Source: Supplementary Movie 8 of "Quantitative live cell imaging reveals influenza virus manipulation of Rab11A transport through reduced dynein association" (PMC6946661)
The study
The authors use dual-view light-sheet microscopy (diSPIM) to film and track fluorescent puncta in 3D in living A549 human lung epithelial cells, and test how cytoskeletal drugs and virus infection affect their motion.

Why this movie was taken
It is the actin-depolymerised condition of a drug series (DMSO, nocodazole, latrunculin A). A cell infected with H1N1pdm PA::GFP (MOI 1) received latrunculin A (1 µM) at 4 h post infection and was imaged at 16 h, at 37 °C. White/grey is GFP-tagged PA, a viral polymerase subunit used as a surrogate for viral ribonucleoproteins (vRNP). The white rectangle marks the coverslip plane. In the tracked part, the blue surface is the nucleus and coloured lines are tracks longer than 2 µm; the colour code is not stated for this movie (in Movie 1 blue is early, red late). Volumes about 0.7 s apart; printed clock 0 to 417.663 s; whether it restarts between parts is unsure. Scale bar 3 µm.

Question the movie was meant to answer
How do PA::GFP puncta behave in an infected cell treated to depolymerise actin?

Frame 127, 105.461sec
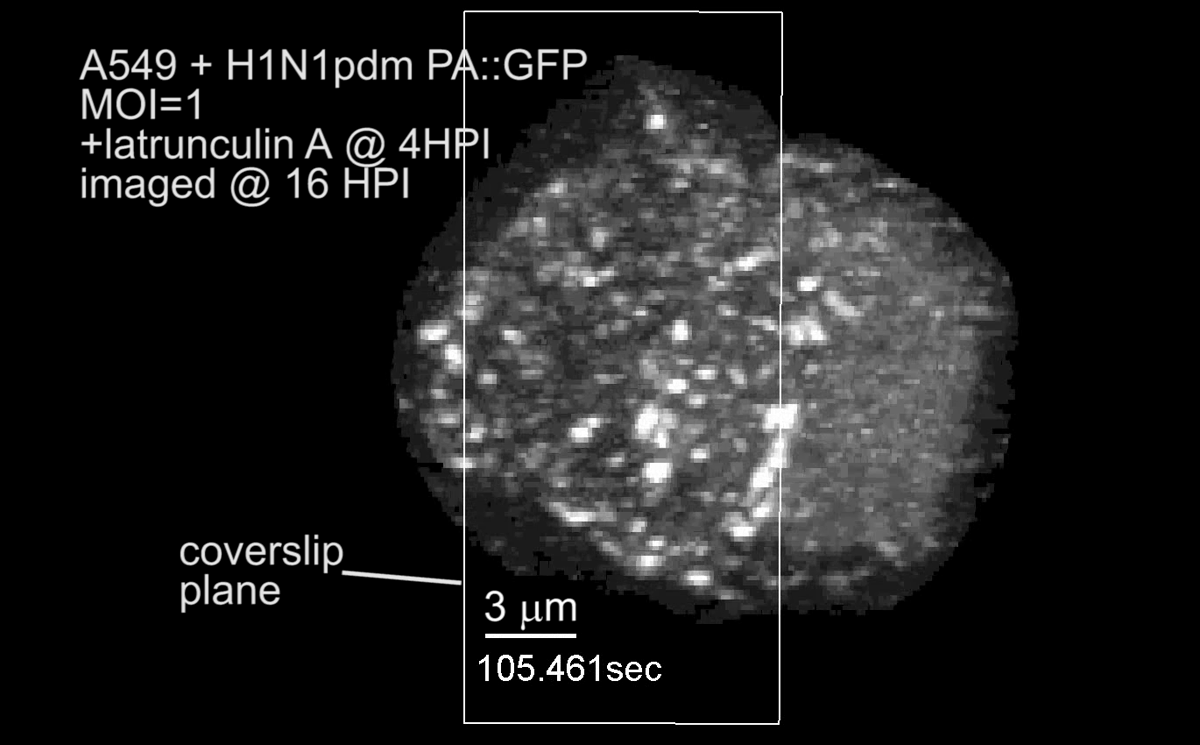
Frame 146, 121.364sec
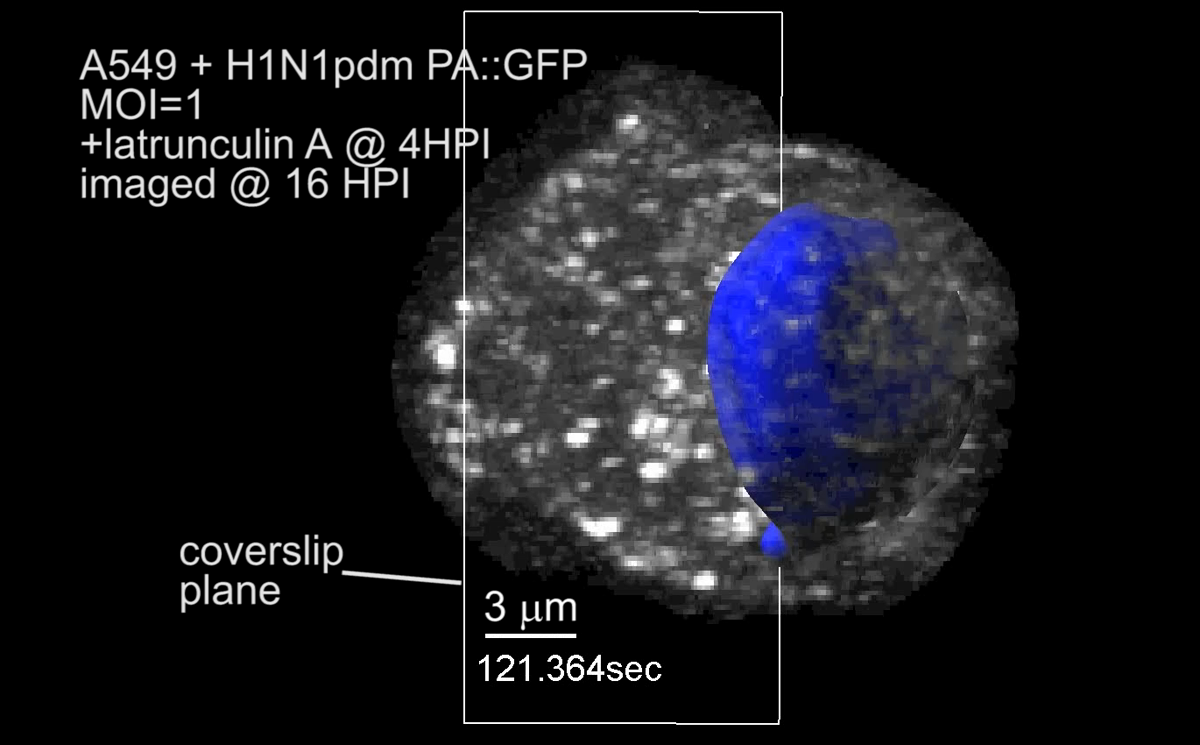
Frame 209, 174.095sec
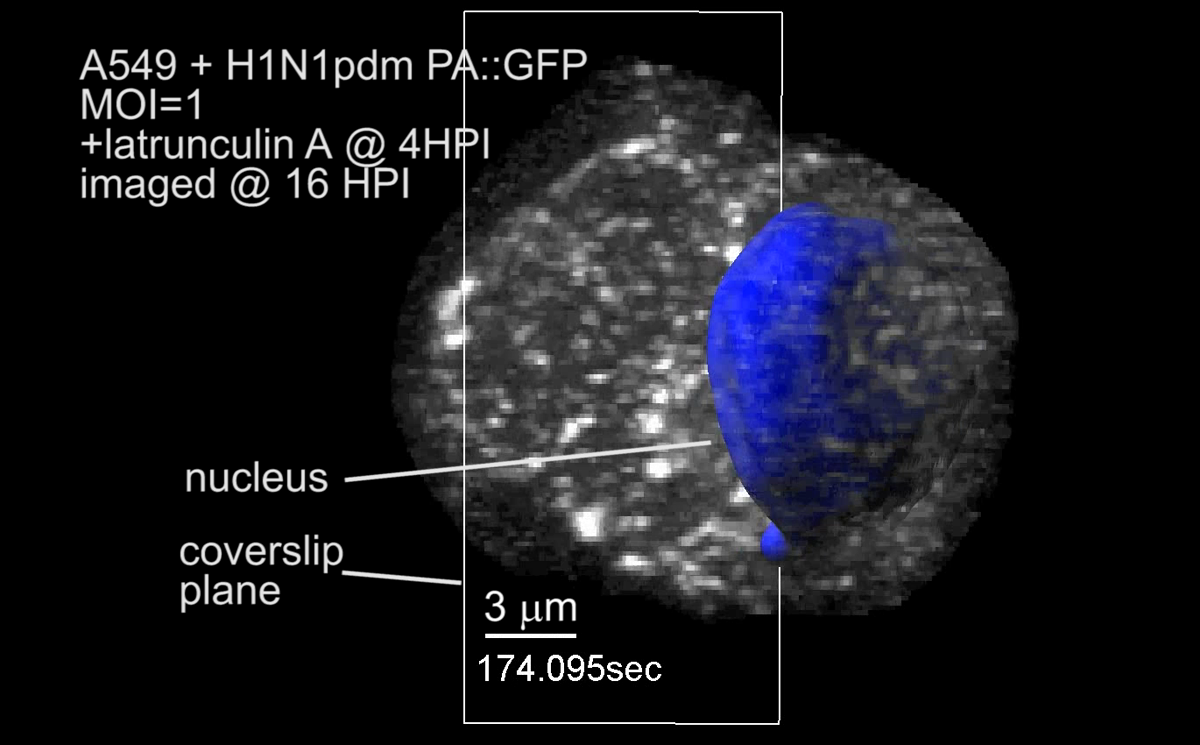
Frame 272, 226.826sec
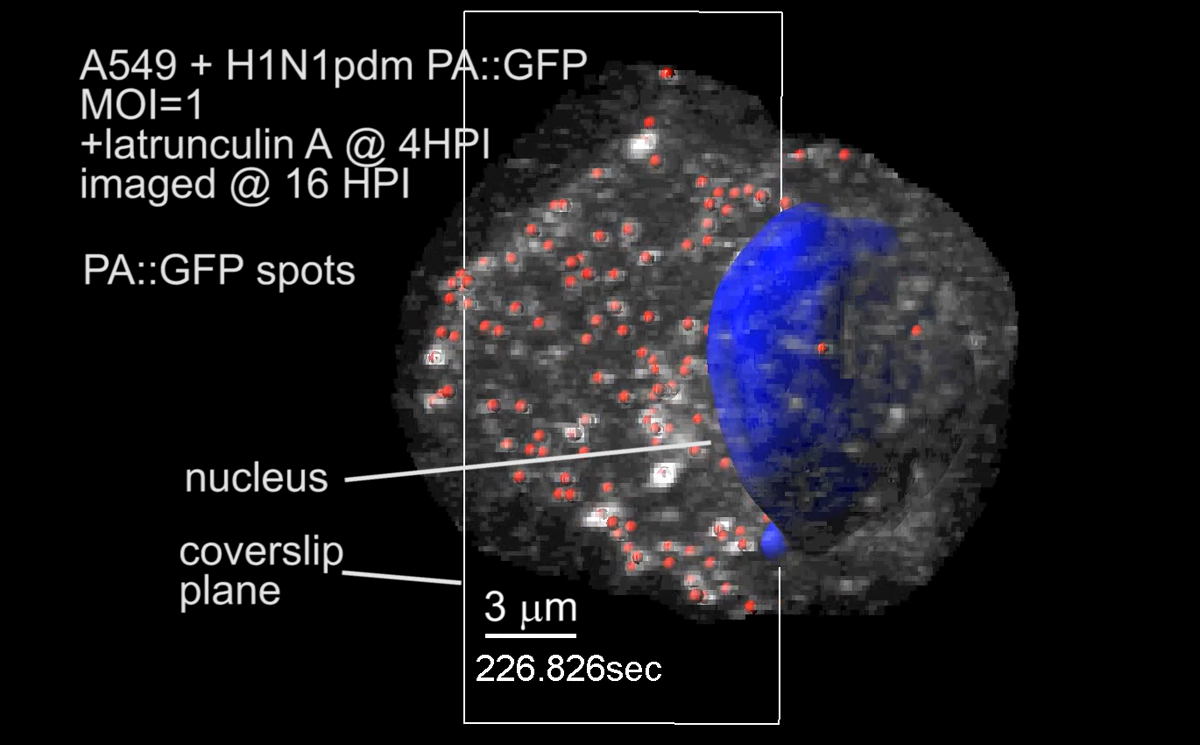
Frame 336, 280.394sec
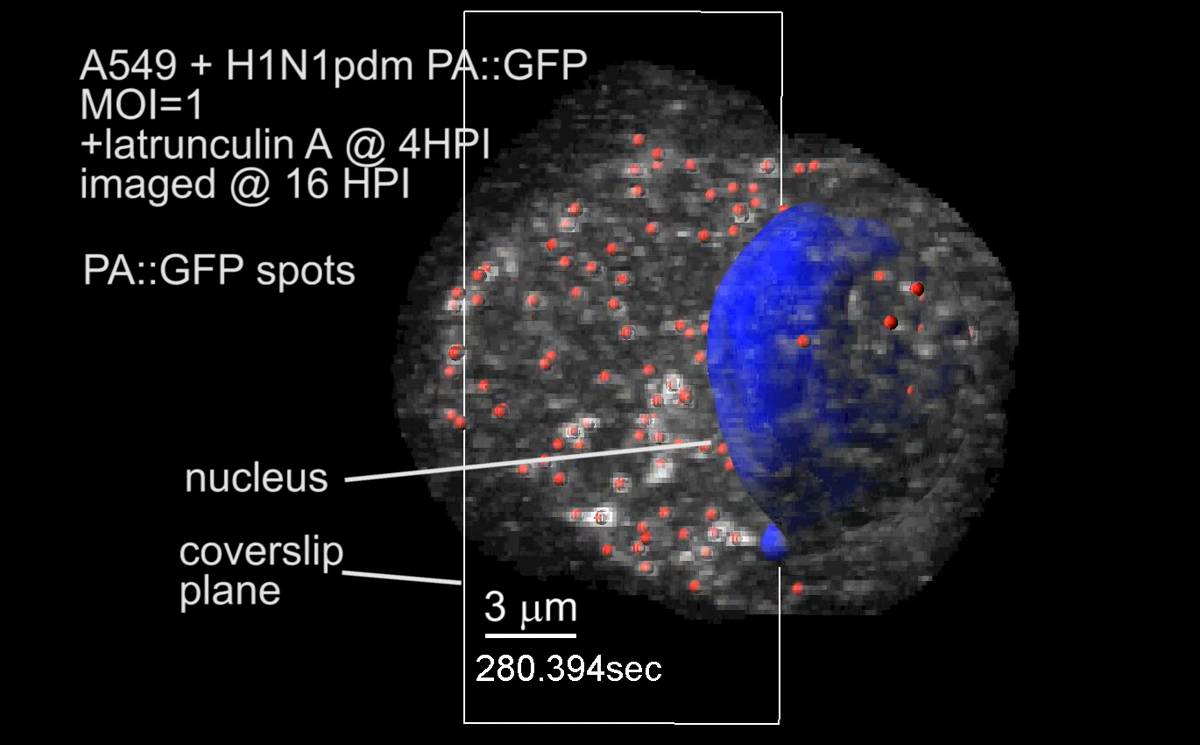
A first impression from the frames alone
A two-lobed vRNP body stays at one mid-cytoplasmic site for over five minutes and outlasts the stable perinuclear body. Seen: from about 71 s to near the end, a bright PA::GFP body recurs at nearly the same place. It is sometimes one oblique rod and sometimes two lobes, and it changes shape and tilt while small puncta around it rearrange. The notes followed the perinuclear body, which vanished near 290 s, but this one remains. Inference: long retention without intact actin needs neither the cortex nor contact with the nucleus. Candidates are a tether to endoplasmic reticulum, a microtubule crossing, a vRNP condensate, or a large membrane too big to move. The two lobes could be two vesicles, or one condensate repeatedly pinching and rejoining.

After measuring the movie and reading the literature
Two flu RNP dots linger side by side
In one flu-infected cell treated to remove its actin skeleton, two bright spots carrying viral polymerase stayed about half a micrometre apart for roughly six minutes before drifting apart, but such neighbours are no more common than chance placement of slow spots would give.

First, what failed or could not be done. A physical link between the two lobes was tested and not supported. Slow puncta scattered at random would give 2.7 such long-lived close pairs in this cell, and one was seen; DMSO (2.2 expected, 0 seen) and nocodazole (14.8 expected, 6 seen) also fall short of chance. Depth and contact with the nucleus or cortex along z cannot be tested in one rendered view, and there is no ER, Rab11A or microtubule label.

The observation itself stands, for one body in one cell. A bright PA::GFP body sits in mid-cytoplasm from about 50 s to the last frame. A centroid tracker followed it through frames 60-500, losing only one black glitch frame. Over about 368 s it never strayed more than 0.43 um from its mean position. The perinuclear body faded at about 290 s while this one kept its brightness. It is best read as two objects: a second spot arrives beside a dimmer resident one at frames 59-64, the pair holds about 0.5 um spacing while its tilt wanders, and in the last 15 frames the lobes open to 0.79 um. No matching double image appears in other puncta, despite a reviewer's complaint of diagonal smearing. One condensate that pinches and rejoins is less likely but not excluded around frames 200-262, where spacing nears the optical limit.

The lobes share part of their motion, but a neighbour about 1.5 um away shares it just as strongly. Local flow is enough. The simplest account is two slow neighbours, possibly at different depths.

The reader's inference is partly supported. Retention with a disrupted actin network is seen, though the paper's staining of sister cells still shows actin clumps. Independence from nucleus and cortex is shown only in projection. Retention is ordinary: 33% of detections here belong to tracks lasting at least a minute, against 35% in nocodazole and 15% in DMSO, one cell each. Cause is untested.

The source paper reports robust transport for this movie, an arrest coefficient still near 0.5, stalled Rab11A vesicles and brief PA::GFP merging, but not this body. The nearest earlier work used PA-GFP with the same drug timing and found inclusions stable over time, docking at ER exit sites, and still fusing and splitting. Most Rab11a endosomes in infected cells are confined. What is left as new is one timed example. Raw 3D volumes with Rab11A and ER labels would settle depth and support.

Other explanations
(1) Two inclusions docked on one shared support (ER, ER exit site) or linked, ~0.2. For: bounded relative displacement (~0.026 um2), 368 s together. Against: pair count at or below chance, and shared motion matched by a neighbour 1.5 um away. (2) One condensate pinching and rejoining, ~0.12. For: rod-like at 0.43 um in f200-262. Against: separate arrival and ending; lobe amplitudes show no steady anticorrelation (r -0.40 to 0.59), though saturation prevents a mass test. (3) Different puncta passing through one site in turn, ~0.05. Against: no gap in ~391 volumes, continuous spacing and angle. (4) Registration or deconvolution double image, <0.05. A reviewer noted diagonal elongation in Movie S8; no matching ghost in other puncta. (5) Retention caused by latrunculin: not supported, since long-lived sites occur in DMSO and nocodazole. Overlap at different depths is allowed within the best explanation and cannot be excluded.

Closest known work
PMC6456594 (opened), nearest: live PA-GFP inclusions with latrunculin A added at 4 h p.i. keep fusing and splitting; inclusions are 'otherwise stable over time'; ER exit sites serve as docking platforms. Same: tag, drug timing, persistence. Differs: PR8, no minutes-long pair followed. PMC10695400 (opened): most Rab11a endosomes in infected cells show confined random movement. Same: confinement as the norm. Differs: Rab11a tag, intact actin. PMC3946384 (opened): PA-GFP foci fuse and travel together; a stationary focus serves as comparator. Differs: fusion, not lasting adjacency. PMC6946661 (source, opened): stalled or tethered Rab11A vesicles, brief PA::GFP merging. PMC5680169 (abstract only): vRNPs and Rab11 on modified ER; no timing. Left as new: only the timed record of one pair (~368 s) in one latrunculin cell.

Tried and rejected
Physical pairing: tested by random placement and not supported; my earlier reading that shared motion showed a link is withdrawn, because a neighbour ~1.5 um away moves with the doublet equally, although (648,420) (x 0.09-0.42, y 0.18-0.29) and (657,471) (x 0.09-0.23, y about -0.1) do so less. The treated-versus-DMSO pair contrast is withdrawn for the same reason. Pair search is also fragile: restricted to f60-146 it found this pair for only 36 s because the linker broke. Fit cross-talk: excluded. Double image: none. Repeats and splices: 108 repeated frames, one black frame, no re-used footage. First persistence run counted scale-bar text as puncta; redone with a mask. Tracker on the perinuclear body jumps to a neighbour after ~f338, so fixed-box signal was used. Brightness steps at about f258-363 coincide with the red-sphere overlay.

